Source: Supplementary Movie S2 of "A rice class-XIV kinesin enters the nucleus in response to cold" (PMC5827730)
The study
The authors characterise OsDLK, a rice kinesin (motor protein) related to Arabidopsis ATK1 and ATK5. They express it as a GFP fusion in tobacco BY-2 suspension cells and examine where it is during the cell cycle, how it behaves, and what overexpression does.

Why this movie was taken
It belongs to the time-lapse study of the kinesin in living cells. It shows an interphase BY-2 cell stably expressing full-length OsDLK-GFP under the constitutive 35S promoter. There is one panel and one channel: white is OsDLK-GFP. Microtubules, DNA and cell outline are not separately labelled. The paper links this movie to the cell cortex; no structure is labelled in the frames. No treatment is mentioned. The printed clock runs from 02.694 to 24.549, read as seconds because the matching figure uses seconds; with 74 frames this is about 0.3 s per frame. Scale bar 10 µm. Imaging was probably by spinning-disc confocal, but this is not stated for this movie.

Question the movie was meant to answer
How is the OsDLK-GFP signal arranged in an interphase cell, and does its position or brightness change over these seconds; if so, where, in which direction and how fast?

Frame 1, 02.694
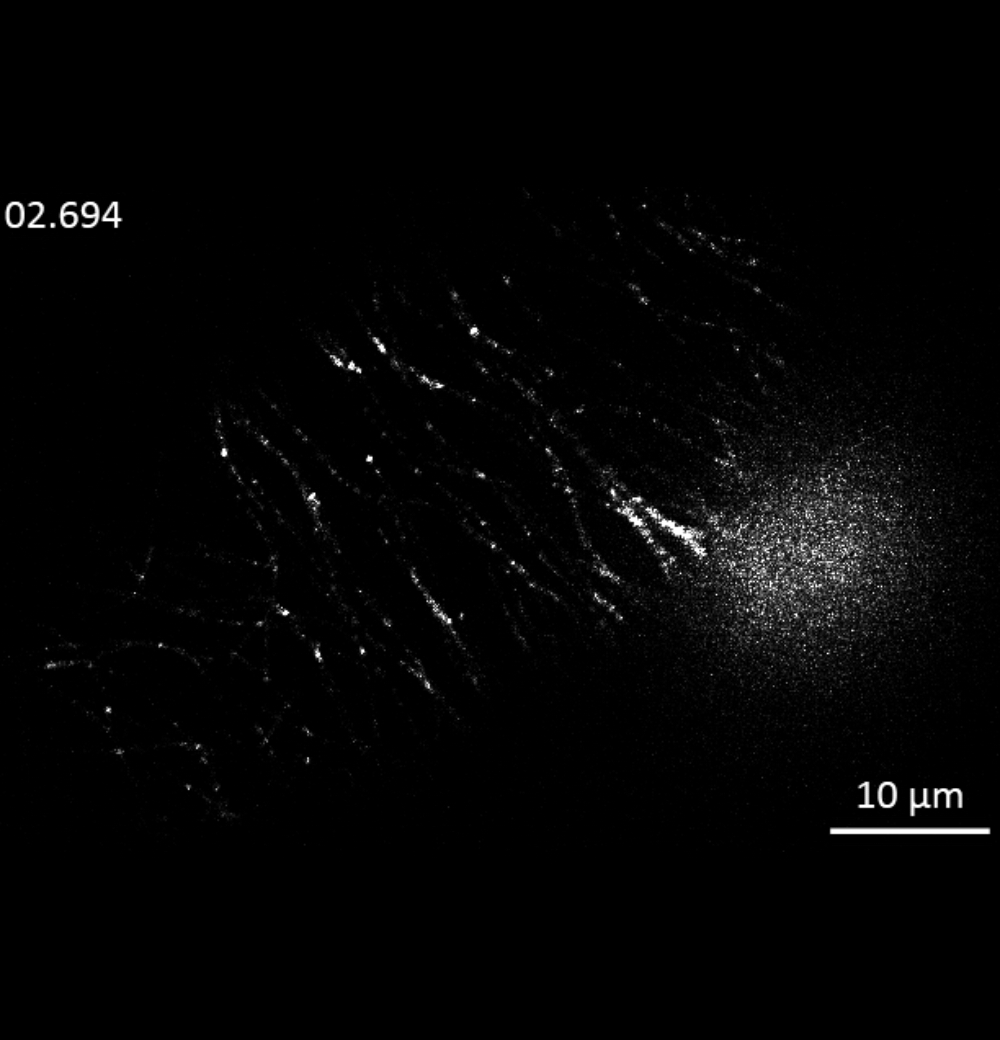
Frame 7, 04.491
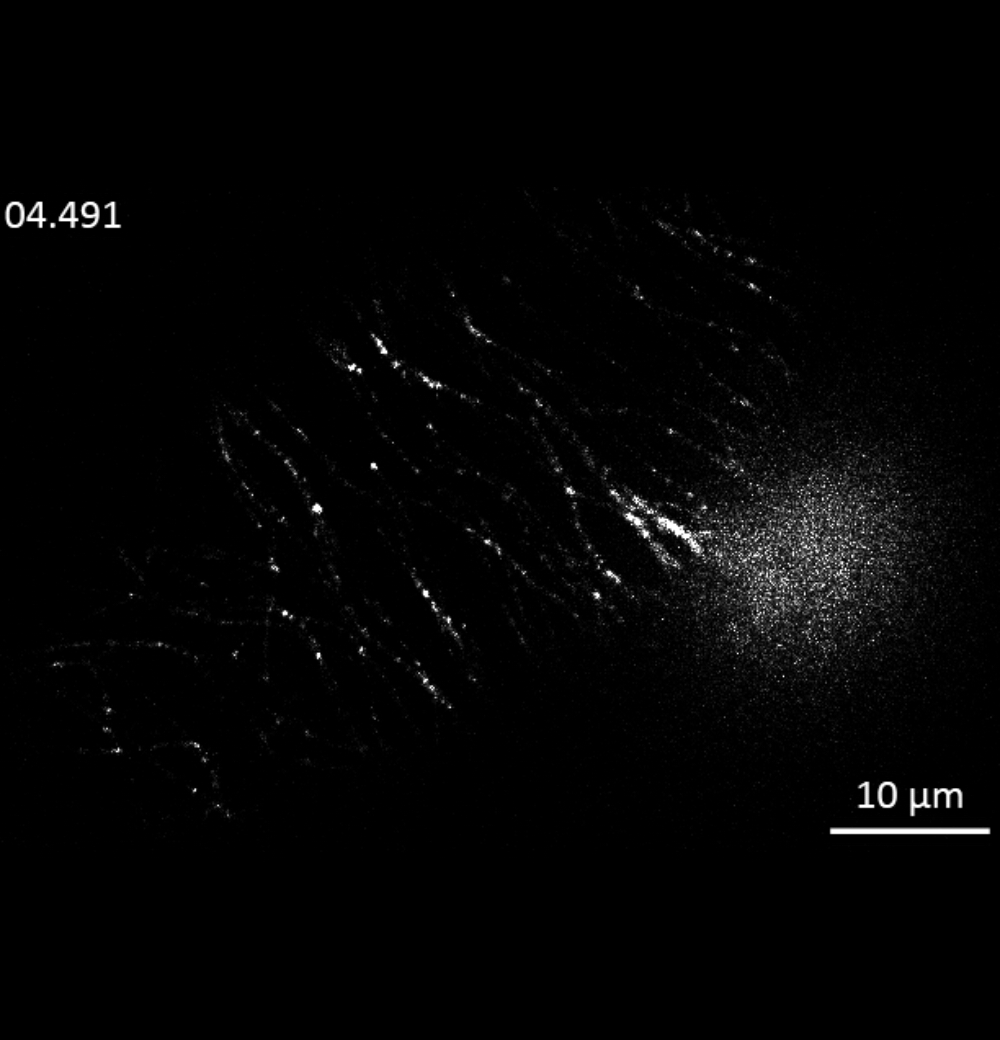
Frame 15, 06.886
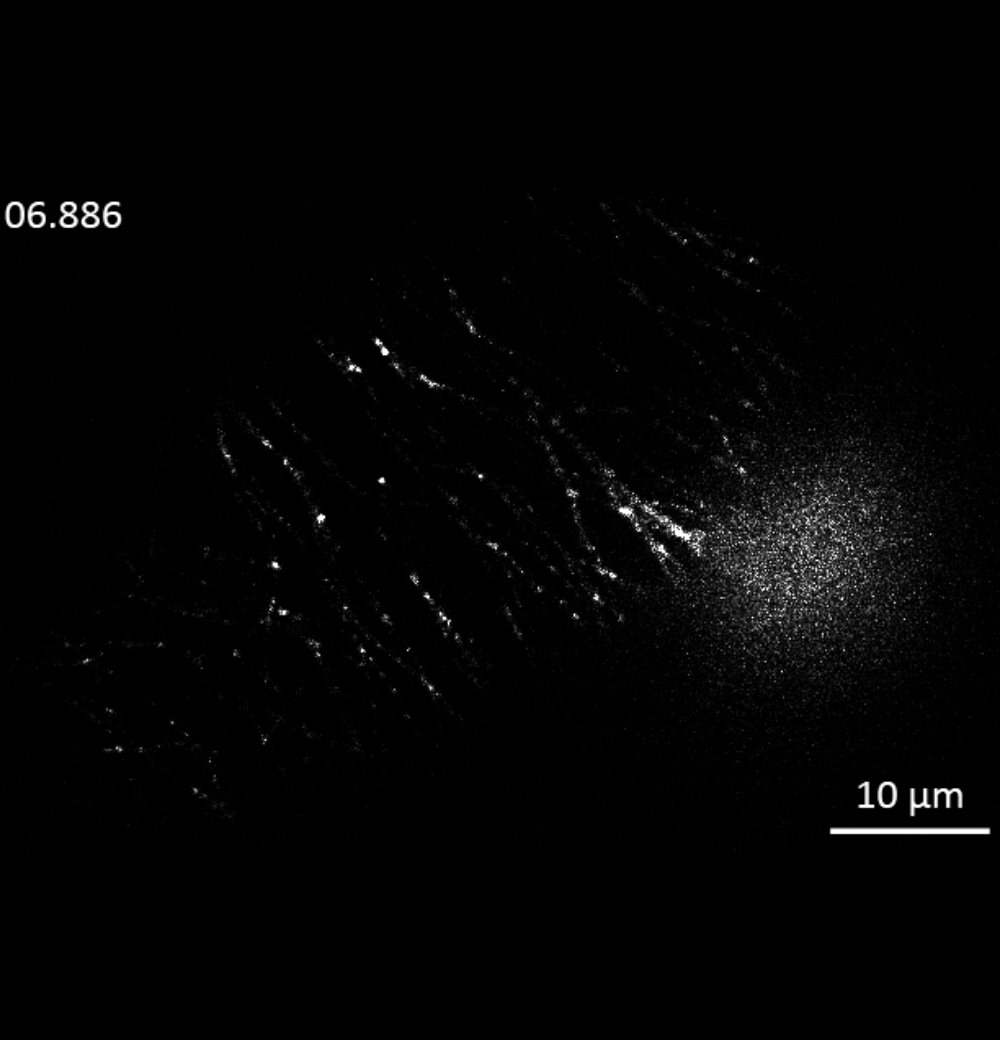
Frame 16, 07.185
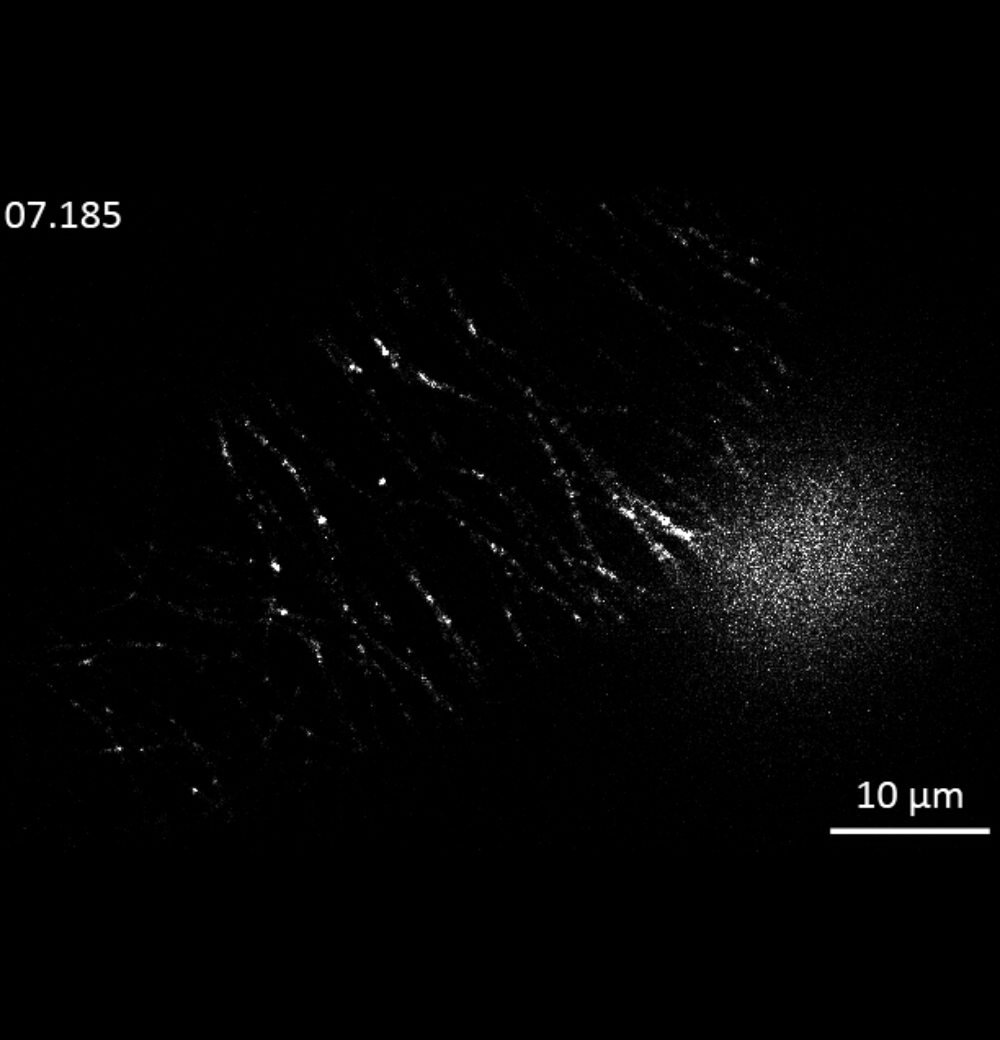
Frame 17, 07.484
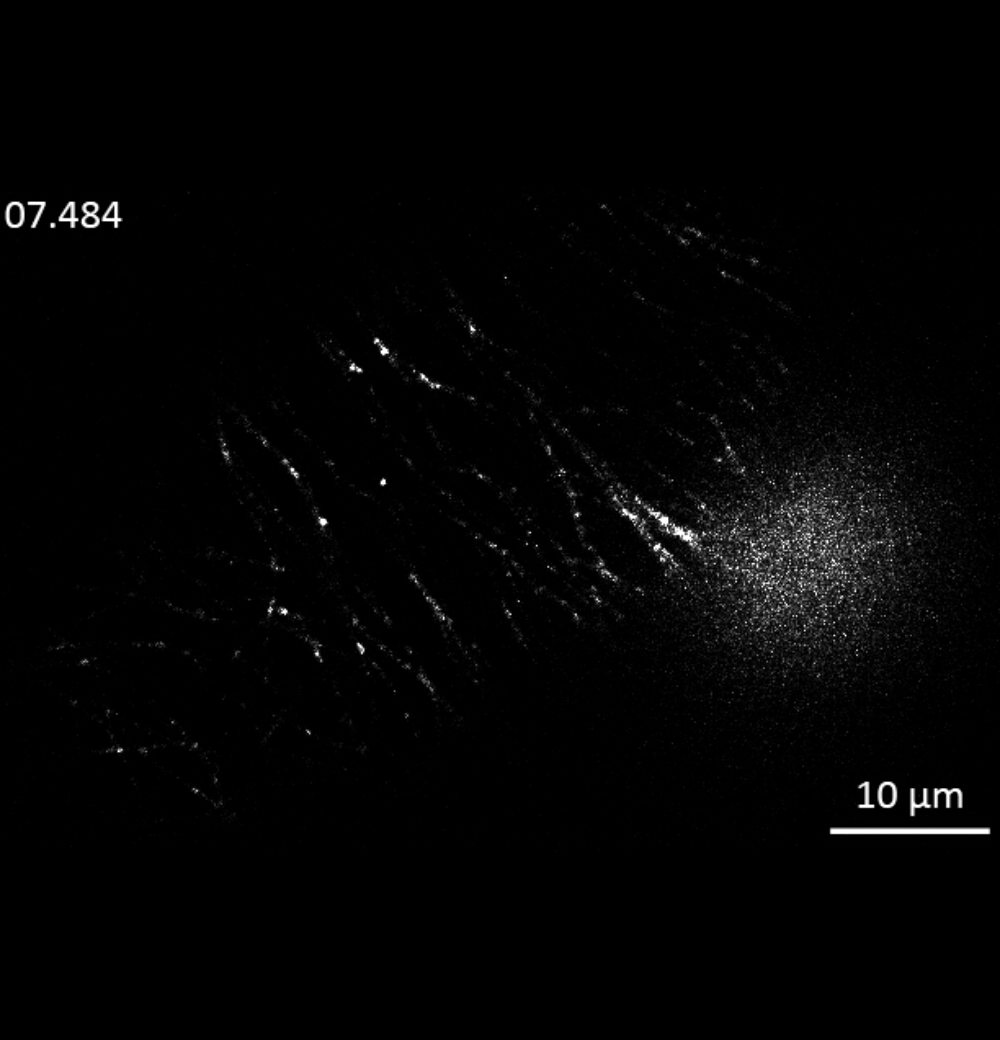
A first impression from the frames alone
A compact cluster travels nearly 6 µm in one direction with dark track behind, slowing to about half its starting speed. The cluster advances in one general direction through the whole movie, about 0.37 µm/s at first and about 0.2 µm/s after 15.9 s, with pauses, while staying compact. Labelled filament lies ahead and almost none behind. Established work puts plant cortical plus-end shrinkage in this speed range and typical growth well below it. The inference is that a non-growing end carries the motor. A slowing end with a constant or growing load could mean that accumulated crosslinking motors resist depolymerisation. Other readings are a processive motor group, photodamage, or a small organelle or aggregate moving along unlabelled actin.

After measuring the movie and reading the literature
Motor cluster may ride a shrinking filament end
In one living tobacco cell, a bright clump of a rice motor protein moved almost 6 µm with glowing filament only in front of it and darkness behind, as would be expected if it rode the end of a shrinking microtubule, although the microtubule itself was not labelled.

The rice kinesin-14 OsDLK decorates cortical microtubules, and its authors score moving GFP spots as a motor travelling along them. The spot examined here is their own example. It is tracked in 74 of 74 frames, moves about 5.7 µm one way and slows gradually from about 0.32 to 0.18 µm/s; array drift is far smaller.

What would decide the cause is missing: there is no tubulin, EB1 or actin label and no drug or motor-dead control, and the only other movie shows dividing cells. One of the three clusters followed also goes against a general claim, since it moves at 0.32 µm/s with labelled lattice on both sides and then stalls. It lies in a bundle, so it is not decisive.

The other two leave a dark wake. Ahead of the main cluster is a thin labelled filament whose curve it follows; behind, signal equals background. At six of six points along its path, signal falls to 9-31% after passage, while matched points on other filaments have medians of 76-111%. A shorter run at 0.44 µm/s falls to 14-28% at four of four points. Bleaching does not explain this.

The simplest reading for these two is a cluster on a shrinking microtubule end. Its speed is well above the authors' in vitro sliding speed of 5.2 µm/min, and a growing end would have label behind it. But the image background is clipped to black: a lattice still holding 20-30% of its label, perhaps 50%, could be invisible. A walking cluster on a thinly labelled or stripped microtubule therefore remains the main rival.

The idea that accumulated motors slow the shrinkage is not supported. Speed goes with raw brightness in the wrong direction (+0.59) and with bleach-normalised brightness in the right one (-0.71), and both disappear when the shared time trend is removed. The slowing is one cluster, with block permutation p = 0.025.

Figure 6b,c shows this very cluster, and its kymograph displays the dark wake and the bend, uncommented in the passages read. The Discussion leaves open whether motor clusters or growing or shrinking ends give the high speed. Kinesin-14 on disassembling ends is known for yeast Kar3. My open-access searches found no plant report, and the ATK5 original could not be opened. What remains new is modest: pixel evidence from two clusters in one cell that the representative trace may record shrinkage. Whether that holds for the 81 published events is untested.

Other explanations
1. Processive motor cluster on an intact microtubule, stripping label or moving on a thinly labelled lattice (about 20%). For: the authors describe motion along microtubules; 1 of 3 clusters has lattice behind it; kinesin-14 clusters can walk (HSET-tubulin 8.9 µm/min for 4.2 µm); clipping could hide up to 20-50% label. Against: signal does not return over the seconds after passage; speed threefold above in vitro sliding, though sliding and cluster walking are not the same assay.
2. Sliding or treadmilling polymer with the cluster at its trailing end (about 8%). Against: a stationary bright feature ahead in the kymograph for several seconds. Not otherwise tested.
3. Organelle or aggregate on actin (about 5%). Against: it follows a labelled filament that loses its label at passage. No actin label, so untested.
4. Bleaching, drift or focus as cause of the dark wake (about 4%). Against: matched filaments keep their signal and drift is small.
5. Growing end (about 1%): label would lie behind, not ahead.
Light-induced breakage starting the shrinkage is compatible with the main reading and untested. Slowing: photodamage, lattice differences or load; undetermined.

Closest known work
Nearest: PMC10281266 (opened at passages): yeast kinesin-14 GFP-Kar3 seen tracking disassembling plus ends, and also growing ends and the lattice. Same: kinesin-14 on a shrinking end. Differs: yeast lysate with visible microtubules; here a plant motor in a living cell, with the end only inferred. What is left as new: evidence from a dark wake (2 of 3 clusters) bearing on a question that the source paper leaves open.
PMC5827730 (source, opened): same cluster and speed; shrinking-end cotransport raised but not tested.
PMC4378638 (opened at passages): tobacco KCH proposed to move with growing plus ends at 3.2 µm/min.
PMC9380777 (opened at passages): cites ATK5 as a plus-end tracker in tobacco cells; the original, PMC1073643, could not be opened.
PMC6037785 (opened at passages): walking HSET-tubulin clusters, the main rival.
PMC5852081 (opened at passages): OsKCH2 processive at 115 nm/s.
PMC4188131 (opened at passages): review; MAP65 stops depolymerisation.

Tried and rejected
Drift and global bleaching as causes of the dark wake. Automatic survey for more directed runs: 8 found against 4-6 in frame-shuffled data, so no population claim or direction bias can be made; at the stricter threshold only the main cluster qualified, 1 of 65 tracks. Load-dependent slowing: brightness correlations have opposite signs raw and normalised and vanish after detrending; speed against lattice signal ahead rho +0.12, p=0.71, detrended -0.43, p=0.16. Motor pick-up from the swept lattice: about 2,900 units against about 8,200 in the spot, so at most +36%, and the nearly threefold bleach-normalised gain is not trustworthy given clipping, saturation and unequal fading.

